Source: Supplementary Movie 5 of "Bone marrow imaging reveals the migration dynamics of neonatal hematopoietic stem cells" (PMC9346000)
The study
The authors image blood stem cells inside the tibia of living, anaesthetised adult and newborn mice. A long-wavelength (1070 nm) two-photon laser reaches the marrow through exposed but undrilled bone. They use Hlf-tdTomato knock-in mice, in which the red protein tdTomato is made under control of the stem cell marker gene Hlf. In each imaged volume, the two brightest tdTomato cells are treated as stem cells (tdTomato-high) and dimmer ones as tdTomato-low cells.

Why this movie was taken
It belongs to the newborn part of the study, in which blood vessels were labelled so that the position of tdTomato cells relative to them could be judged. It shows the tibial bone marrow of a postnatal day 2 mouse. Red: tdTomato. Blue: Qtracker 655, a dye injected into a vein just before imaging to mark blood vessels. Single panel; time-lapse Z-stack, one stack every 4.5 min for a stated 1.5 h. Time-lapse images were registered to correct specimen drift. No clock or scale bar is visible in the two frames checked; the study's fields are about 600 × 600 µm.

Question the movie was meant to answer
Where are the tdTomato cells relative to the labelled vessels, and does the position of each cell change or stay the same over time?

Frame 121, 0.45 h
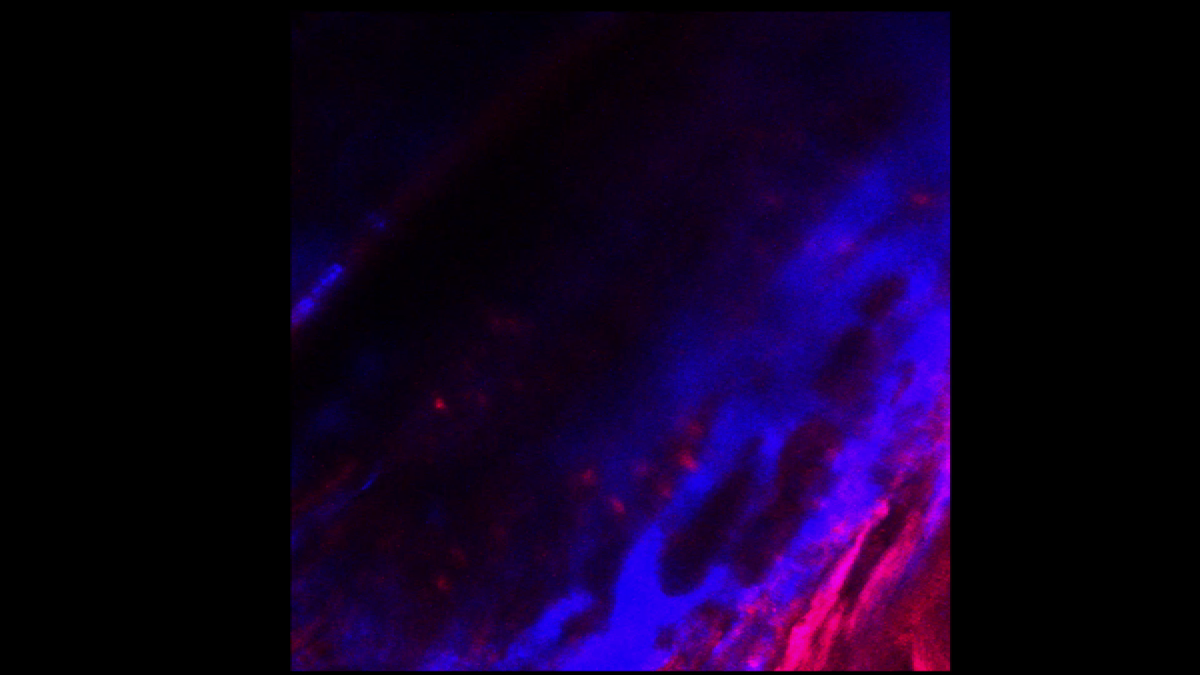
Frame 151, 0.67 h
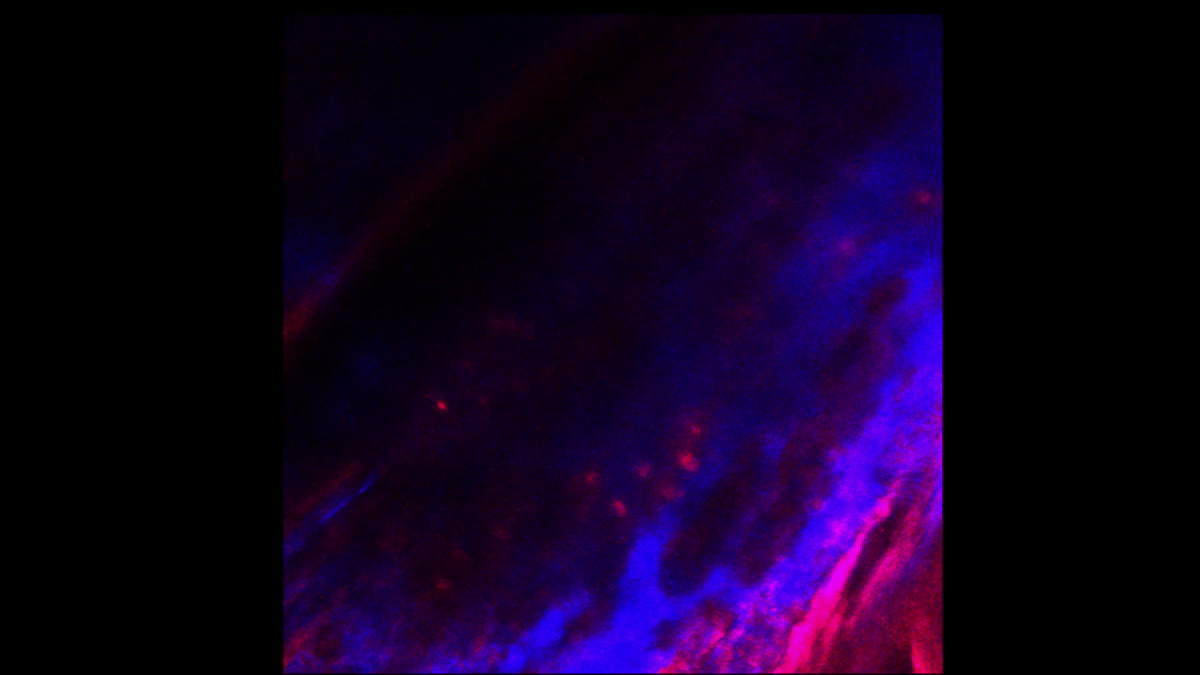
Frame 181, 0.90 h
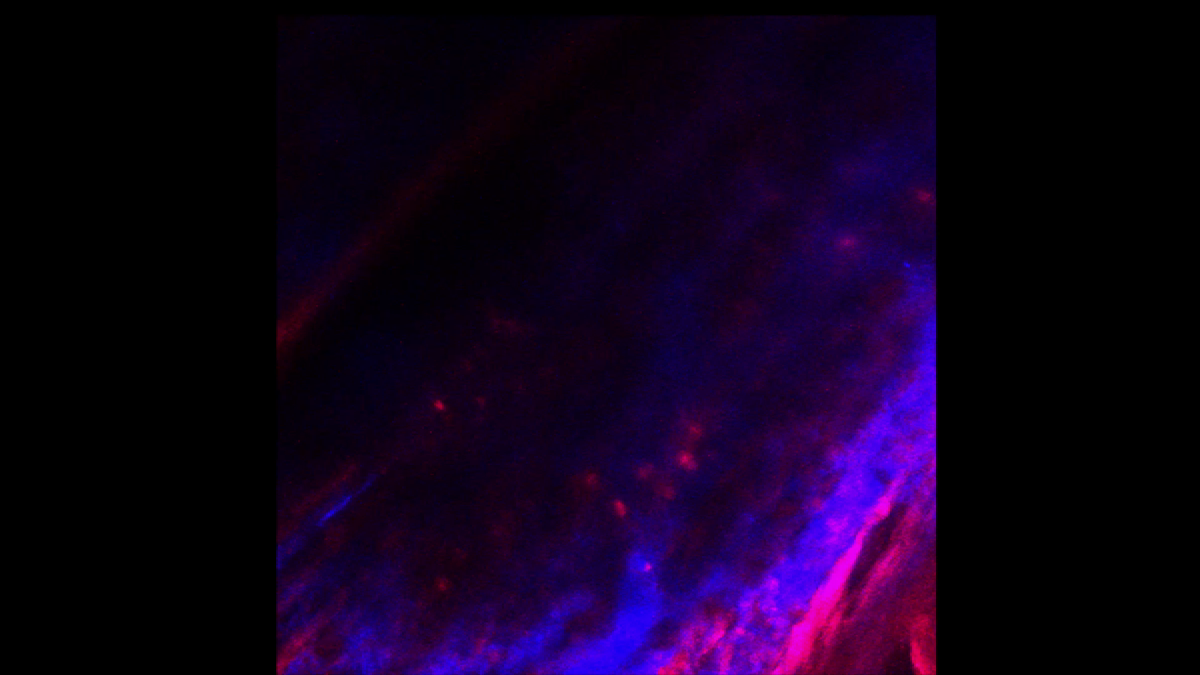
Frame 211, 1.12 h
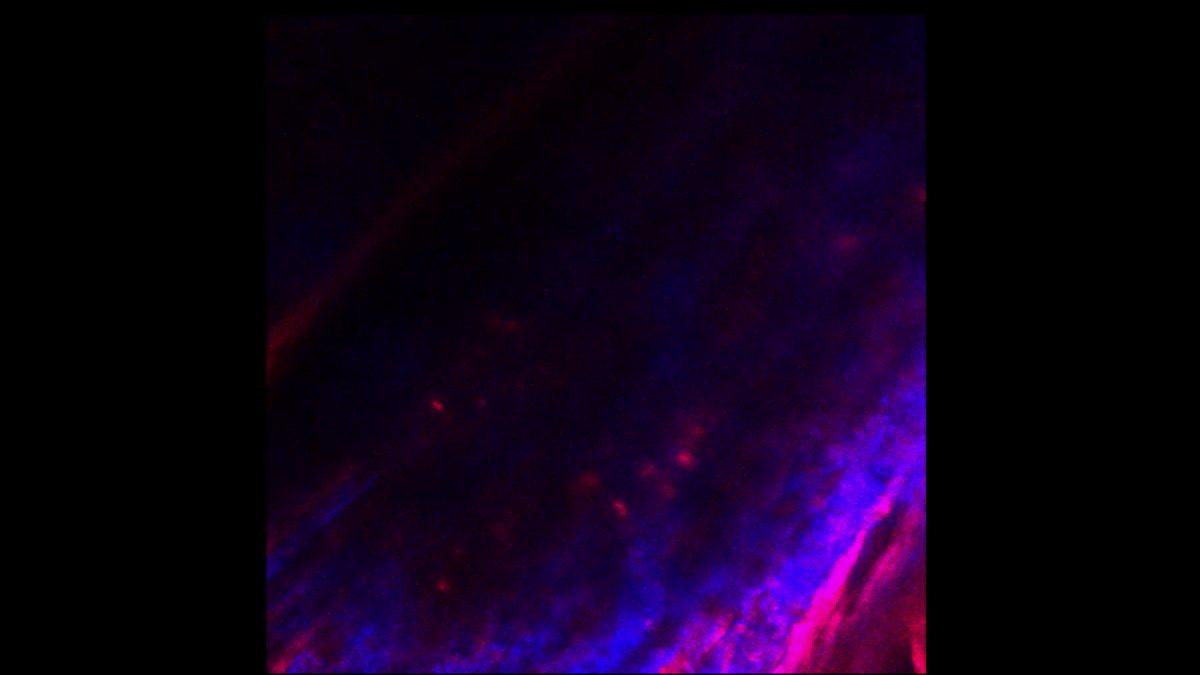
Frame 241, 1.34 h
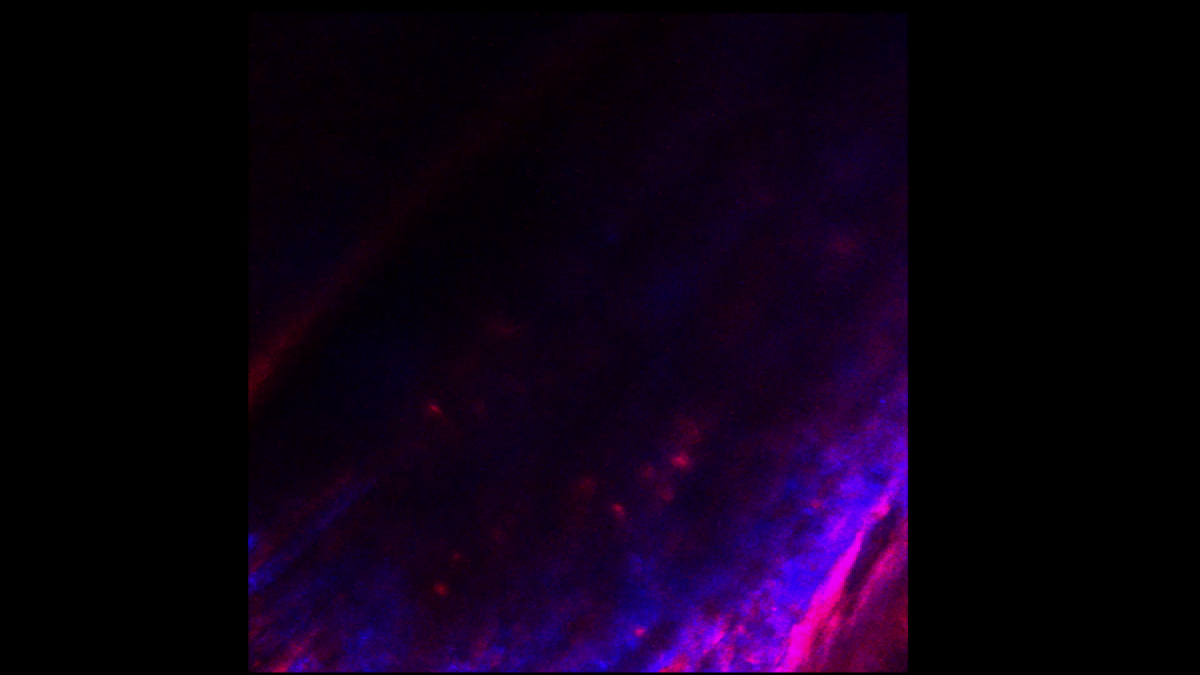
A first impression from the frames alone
One small cell, visible in both channels, moves along the sinusoid while neighbouring tdTomato cells stay anchored. Frames show: a compact spot absent before about 0.75 h appears at the sinusoid tip, shifts stepwise toward the base by 0.90 h, and briefly outshines the resident cells in the tdTomato channel, while the cluster a few tens of micrometres away does not shift. Established: micrometres per minute is a leukocyte crawling range and far too slow for free blood flow. Inference: it is an intravascular or perivascular migrating cell, either a dye-carrying or autofluorescent myeloid cell or a tdTomato progenitor searching for a lodging site. At postnatal day 2, when stem cells are known to be colonising marrow, the second option would be worth having.

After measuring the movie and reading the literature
A labelled blood stem cell creeps along vessel
In a newborn mouse's shin bone, one red-labelled presumed blood stem cell moves roughly 160 to 240 micrometres along the line of a marrow blood vessel and then stops while its neighbours stay put, which the paper itself already reports and plots.

Around birth, blood stem cells leave the liver and settle in bone marrow (established). The first reader saw one spot move down a forked marrow vessel while labelled neighbours stayed still, and asked whether it was a stem cell looking for a place to lodge.

What cannot be answered here comes first. The movie carries no marker beyond brightness, no usable depth data for this cell and no measure of flow. It cannot show that the cell is a stem cell, that it crawls rather than being carried, or that it leaves the vessel.

The moving spot is real: one cell, in one mouse. In the red tdTomato channel it can be followed from 31.5 min, or from 36 min if the first long step is distrusted, to 63 min, then stays almost still to 90 min. It covers 242 um, or 156 um without the first step, at 3.6-19 um/min, and slows to 0.2-1.5 um/min after stopping. All five tracked neighbours stay put, so drift does not explain it. A search for short-lived spots found only this track in the marrow. The track lies on the vessel dye seen early in the movie; only 0.9% of shifted copies of the track do as well. The dye had largely faded from the upper strand by the time the cell crossed it.

The spot has a faint blue signal in seven of eight frames, but in the same proportion to red as in stationary labelled cells, so spill-over between channels is enough to explain it. One frame is slightly higher. This favours a tdTomato cell over a dye-carrying myeloid cell without excluding the latter.

The source paper already contains the finding. Fig. 5c marks this cell from 31 to 100 min, draws its track and marks a stationary neighbour. The text says the cell attached to the vessel, and the Discussion argues that the low speed means active homing. Of six neonatal bright cells plotted, only two are clearly fast. A second neonatal movie has another moving cell; the adult movie shows no comparable one.

One loose end is weak. The cell stays near the edge of the disappearing dye at four of seven time points, as passive carriage might look, but not at the other three, and focus drift could make the same pattern.

Verdict: observation confirmed with corrections, interpretation partly supported, already reported by the authors; low interest.

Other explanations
1. Dye-loaded or autofluorescent myeloid cell (about 8%). For: small, round, crawling speed; blue excess at 45 min (ratio 0.18). Against: blue/red slope equals that of stationary residents. Red autofluorescence is untested.

2. Different cells in successive stacks (about 5% overall; higher for the first link alone). For: sampling interval, the 19 um/min first step, the dim frame. Against: one spot at a time in order, no stray transients in the marrow.

3. Drift or focus sweep along a tilted structure (about 2%). For: the window shifts 64 px and resident brightness rises then falls. Against: residents hold position while a compact spot follows a bent path.

4. Passive carriage in near-stagnant plasma rather than crawling (about 15-20%, a sub-case of the main explanation). For: at 45, 49.5, 54, 58.5 min the dye edge (70% of maximum) is at 118, 125, 134, 176 um along the path and the cell at 113, 127, 145, 178 um. Against: at 36 and 40.5 min the cell is 71 and 36 um behind the edge; at 63 min it is 14 um beyond it; later edge values are undefined or unstable; an absolute-threshold map does not match closely (dye leaves at 31.5 min where the cell passes at 36-40.5, and at 63-76.5 min where it passes at 58.5-63); dye loss has a field-wide gradient (plane R2 0.33) that drift or tilt could make.

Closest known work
PMC9346000 (source, opened): same cell, track and interpretation. Left as new: only the partial coincidence with the dye edge, which is not established.

PMC368169 (opened, selected passages): fetal stem cells circulate at low levels and seed marrow gradually, measured by transplantation and migration assays. Same process, but no live tracking in the passages read.

PMC9477881 (abstract only): functional stem cells appear in marrow near birth; no live imaging in the abstract.

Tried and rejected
Blue as evidence of dye in the cell: matches bleed-through. My first draft said no blue travels with the cell; that was too strong, since a small excess is there in 7 of 8 frames. Registration drift as the cause: rejected by resident tracks. Dye edge as proof of passive flow: fails at 3 of 7 points. Automatic detection in Movie 6 was contaminated by registration jumps, so it was judged by eye.

